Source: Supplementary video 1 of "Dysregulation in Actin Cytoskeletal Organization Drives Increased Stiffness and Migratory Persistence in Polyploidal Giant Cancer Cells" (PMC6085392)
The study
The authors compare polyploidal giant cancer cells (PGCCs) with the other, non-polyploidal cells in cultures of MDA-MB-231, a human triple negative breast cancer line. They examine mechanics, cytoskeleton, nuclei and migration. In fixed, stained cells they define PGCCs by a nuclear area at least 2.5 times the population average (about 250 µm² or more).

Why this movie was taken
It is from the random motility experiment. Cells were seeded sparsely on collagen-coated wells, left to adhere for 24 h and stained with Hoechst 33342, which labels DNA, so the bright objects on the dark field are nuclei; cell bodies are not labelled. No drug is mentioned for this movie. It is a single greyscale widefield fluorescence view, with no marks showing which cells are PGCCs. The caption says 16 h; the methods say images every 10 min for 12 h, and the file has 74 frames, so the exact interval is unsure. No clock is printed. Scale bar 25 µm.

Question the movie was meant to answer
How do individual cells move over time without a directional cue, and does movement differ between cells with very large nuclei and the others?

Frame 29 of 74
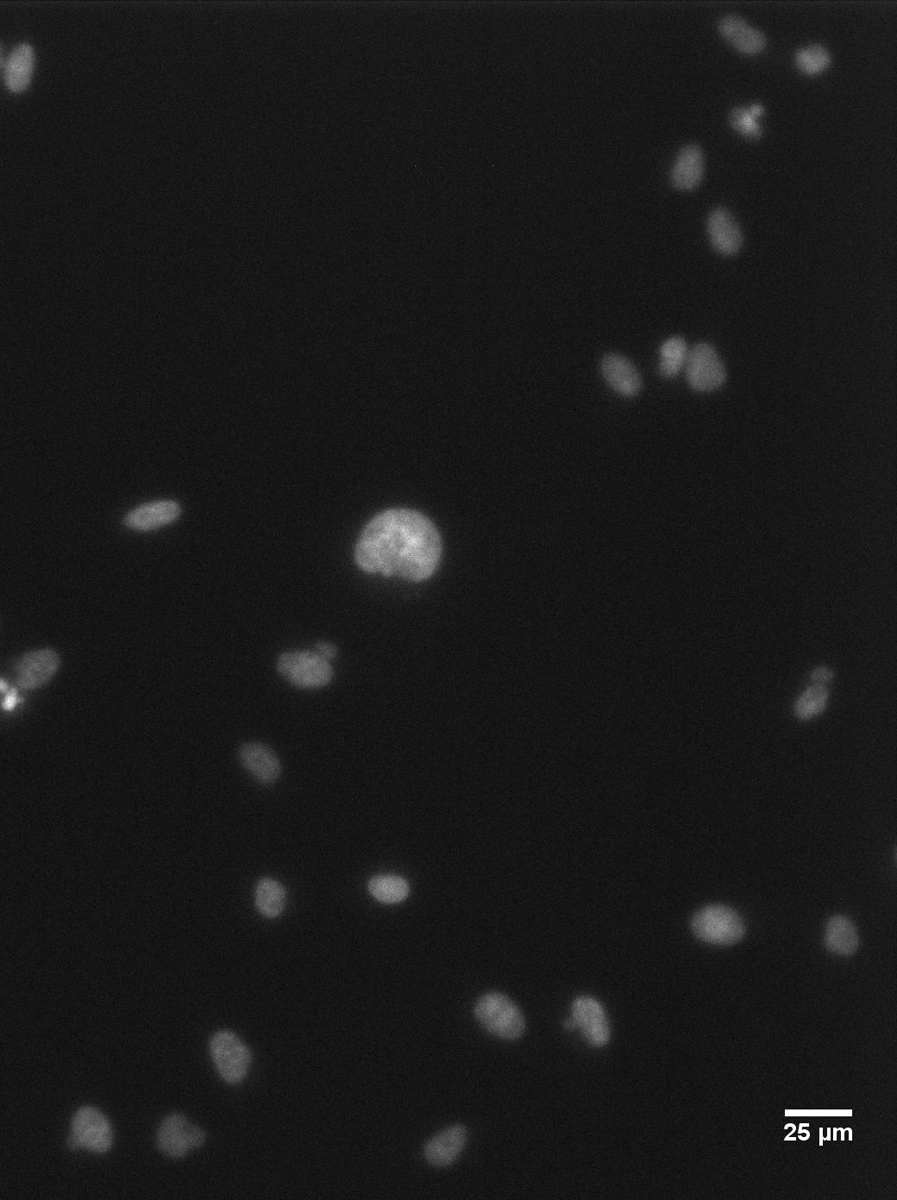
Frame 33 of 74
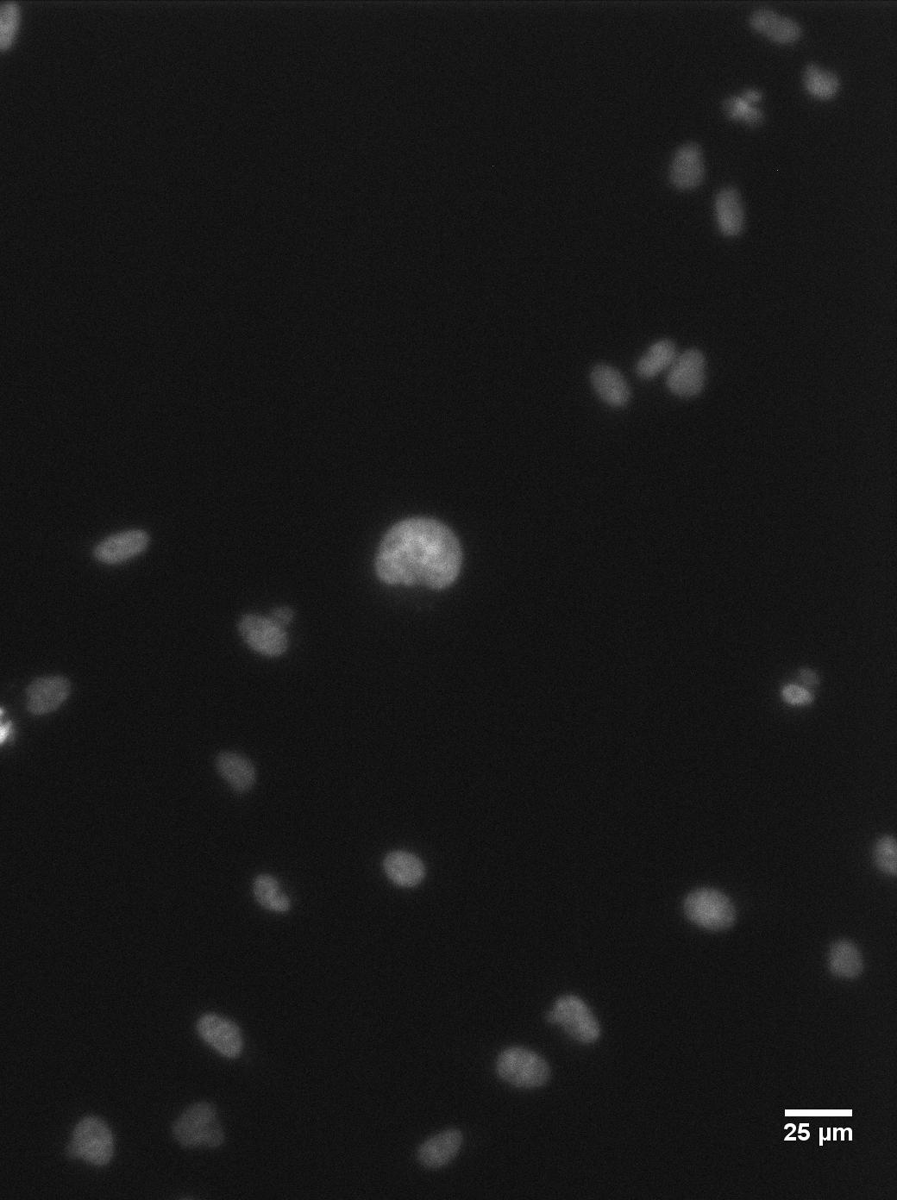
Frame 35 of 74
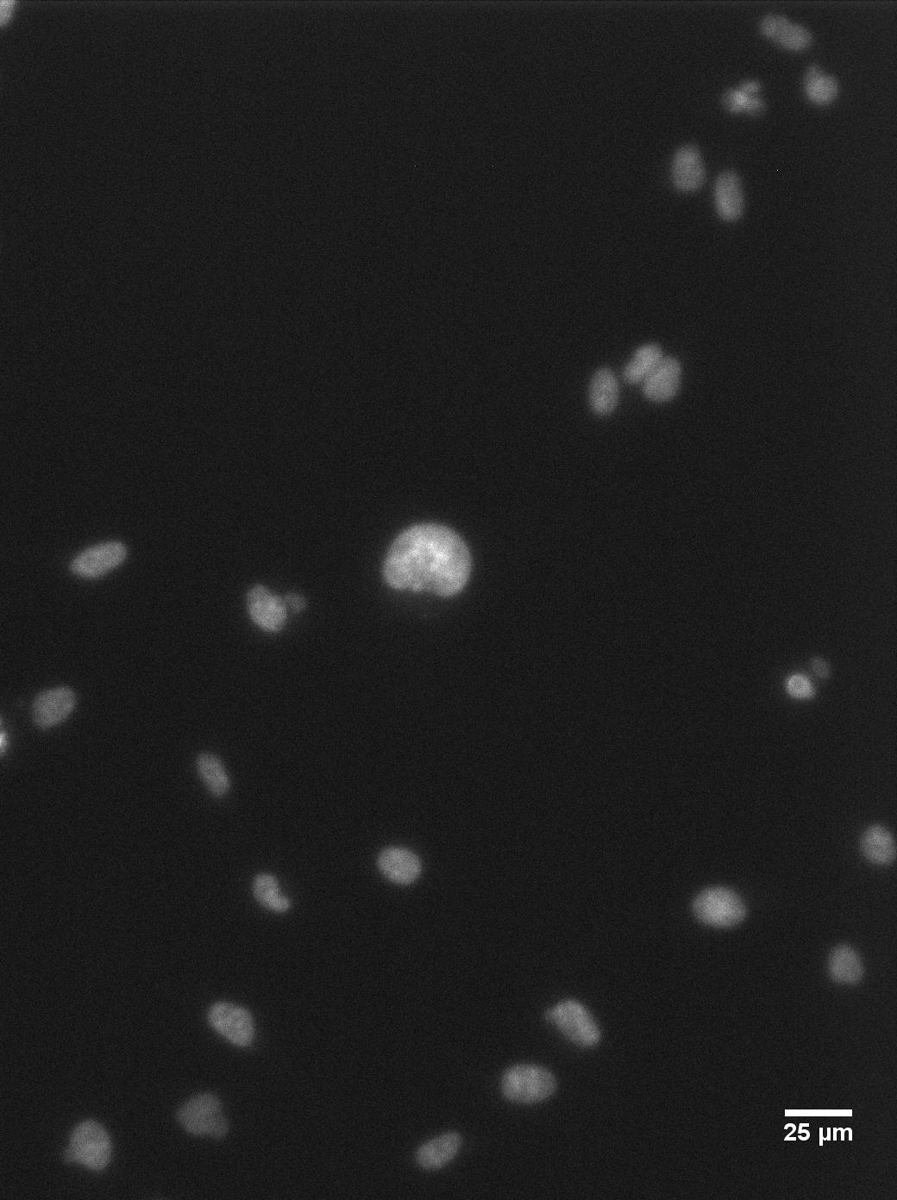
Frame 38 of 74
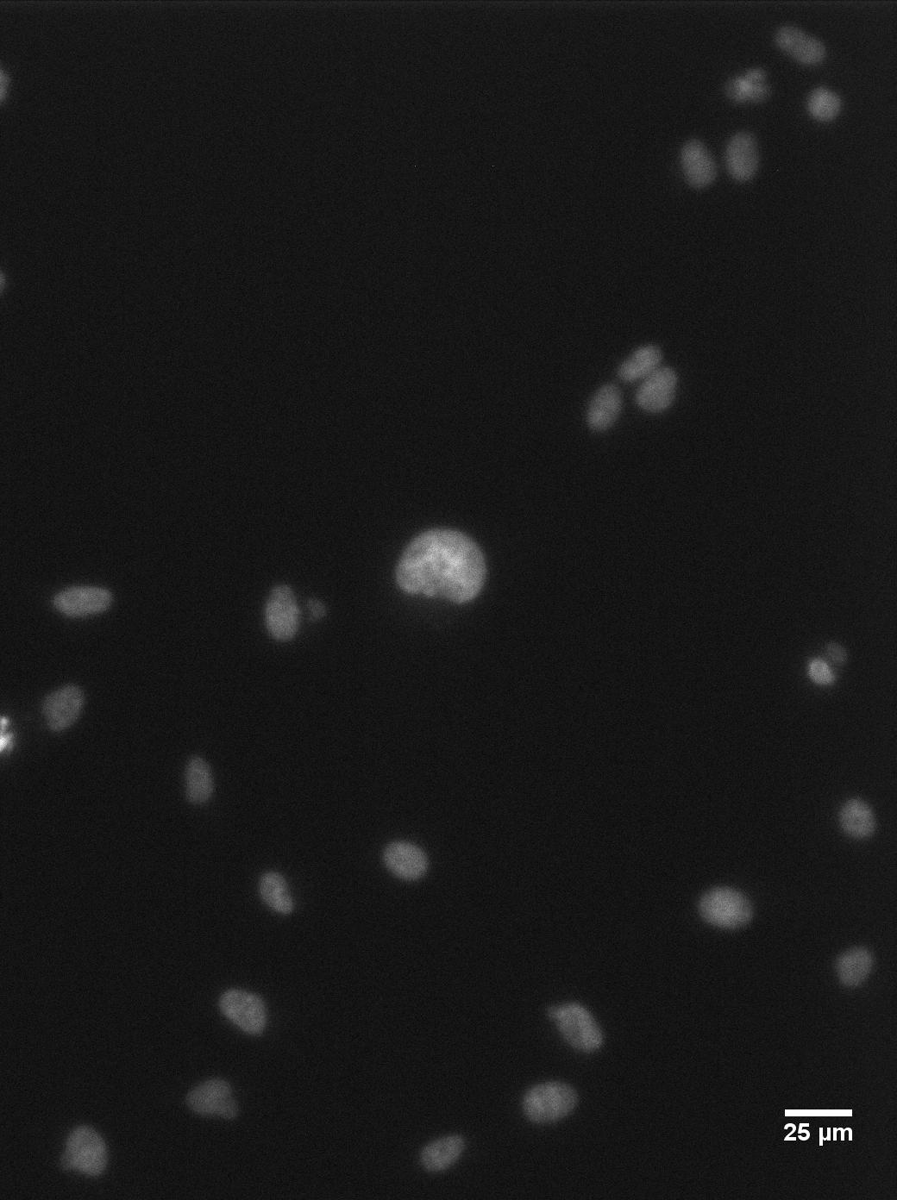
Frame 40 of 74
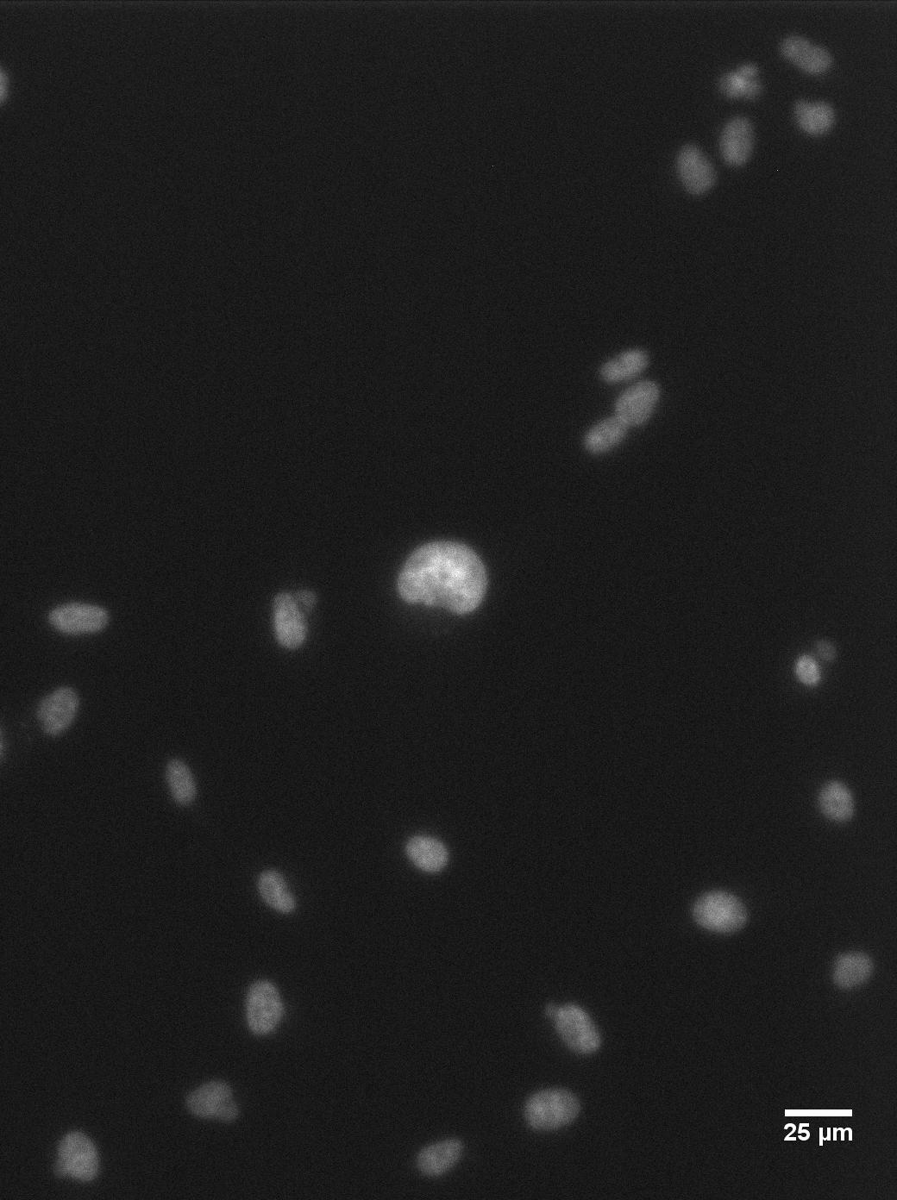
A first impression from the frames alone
Abrupt nuclear compaction for about two hours, then reopening as a longer, later hooked nucleus: possible mitotic slippage. Seen: an oval nucleus shrinks and brightens within one interval (29-30). It stays small and bright to about frame 40, dims by 42 and is long again by 44-46, then bends into a hook. No segregation appears, and earlier notes found its total DNA signal nearly unchanged. The notes used the reversal to reject mitosis. Established: prolonged mitosis can end without segregation and leave an irregular, lobed nucleus, which is one known route to polyploidy. Inference: a failed mitosis therefore remains possible and would bear directly on how giant cells arise. Against it, the compact nucleus moves several micrometres per few frames, no plate is resolved and the small body does not obviously condense. Temporary cell rounding, which would make the nucleus taller and narrower, is the simpler alternative.

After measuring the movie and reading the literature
A shrinking nucleus that mimics failed cell division
One cancer cell nucleus suddenly lost about 40% of its apparent area, brightened and reopened about two hours later, but its DNA signal fits an unreplicated cell, so it more probably became rounder and flattened again than failed to divide.

The tests that would settle this, a view of the cell body, nuclear height and a cell-cycle marker, cannot be run on this single DNA-channel movie. No clear normal division was recognised in it for comparison either.

What is seen, in one nucleus, is real. An oval nucleus with a small separate DNA body shrinks between frames 29 and 30, stays small and bright for twelve frames and reopens over frames 42-44. Fitted area is 110, 69 and 106 µm² before, during and after; peak brightness 71, 108 and 73; DNA signal 62.7k, 61.2k and 63.5k. A second method, summing masks, finds a 5-7% rise in total signal while compact, so 'conserved' is true only to that precision. The nucleus then bends into a lasting hook beside the still separate small body.

The failed-mitosis reading is not supported. Of 39 tracks, 22 have signals of 50-81k, 2 of 90-95k and 13 of 103-146k, as expected for unreplicated and replicated nuclei (inference). The target's total of 73-78k lies in the upper part of the lower group, and uneven lighting is too small to hide a twofold difference. In seven of seven frames where the two bodies are separate, the compact nucleus is a smooth near-round ellipse, unlike simulated plates, rings or clumps. The small body never condenses, which is weak evidence because micronuclei often persist through division. Widefield DNA signal in an aneuploid line is approximate, so I keep 5% for slippage.

Is it unique? A scan flagged 11 of 34 tracks, but loosely; three reached the target's strength, including the giant nucleus. Another nucleus, at 75-80k, was seen shrinking and reopening around frames 66-72. Its texture was rougher, overlapping the simulated plate, though its outline was not plate-like. Reversible shrinkage is therefore not confined to low-DNA nuclei, and DNA content argues about this cell only.

The best explanation, untested, is that the cell rounded and respread, making the nucleus taller and then flat again. Constant-volume flattening with cell spreading is established, and interphase rounding superficially resembles mitotic rounding. True volume loss remains possible.

The source paper plots only motility from this experiment (Fig. 4); slippage appears as a scheme in Fig. 7A, not as an observation. What is left as new is one example of a known behaviour. Its practical lesson is modest: here, shrinkage and brightening of a Hoechst-stained nucleus did not by themselves identify mitosis. It gives no evidence on how giant cells arise.

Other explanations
1. Failed mitosis or slippage, 0.05. For: abrupt onset, about 2 h duration, return without division, later bent nucleus. Against: low-group DNA signal, peak only x1.5, no bar, ring or clumps in 7 of 7 separable frames, uncondensed small body. Limits: widefield ploidy is approximate, this line is aneuploid, and an individual cell can sit off its group. The small body is weak evidence, since most micronuclei persist by count across cycles including mitosis.
2. True reversible loss of nuclear volume in interphase (osmotic or light stress), 0.10. For: one projection cannot separate height from volume; dye plus repeated excitation is a stress. Against: the small body in the same cell does not shrink and the cell recovers while imaging continues.
3. Nucleus turned on its side, 0.03: expects a bar; the outline is nearly round.
4. Focus, gain or display artefact, 0.01: small body and signal stable.
5. Dying cell, 0.01: the nucleus reopens and is followed to frame 74.

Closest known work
Nearest: PMC8730821 (passages opened). Same: nuclei are round in round cells, flatten at constant volume as cells spread, and follow the moving cell boundary. Differs: mostly spreading or elongating fibroblasts. Left as new: only this example, a spontaneous there-and-back change in a migrating MDA-MB-231 cell with a small extra DNA body.
PMC10308086 (passages opened): constant volume and excess lamina area permit such shapes; a model with spreading cells.
PMC10165398 (passages opened): interphase rounding after partial loss of adhesion superficially resembles mitotic rounding; HeLa with Accutase, not spontaneous.
PMC13672370 (passages opened): slippage gives irregular nuclei, but in tetraploid cells.
PMC7502055 (passages opened): most micronuclei persist through the following cycle.
PMC9960874, PMC7215480 (abstract openings only): slippage in MDA-MB-231 after doxorubicin.

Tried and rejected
Searched for a real mitosis as positive control: brightest compact objects in every frame were listed; none inspected was a clear plate giving two daughters, but this was not an exhaustive lineage search, so simulations were used. The scan for similar events is loose: half-maximum area also falls when a nucleus has a bright spot, several flags are single frames or fall in low-gain frames 8-15, it misses nuclei in contact, and it flagged nucleus 16 in frames where the pictures show an ordinary oval nucleus. Its 11 of 34 is therefore not a rate of true compaction. Small-body ratio rise in frames 29-32 (0.29-0.33) comes when the bodies overlap and returns to 0.23-0.27. Texture rise to 0.17 in frames 30-32 is the small body inside the same mask. Raw brightness follows frame gain, so signals were normalised.

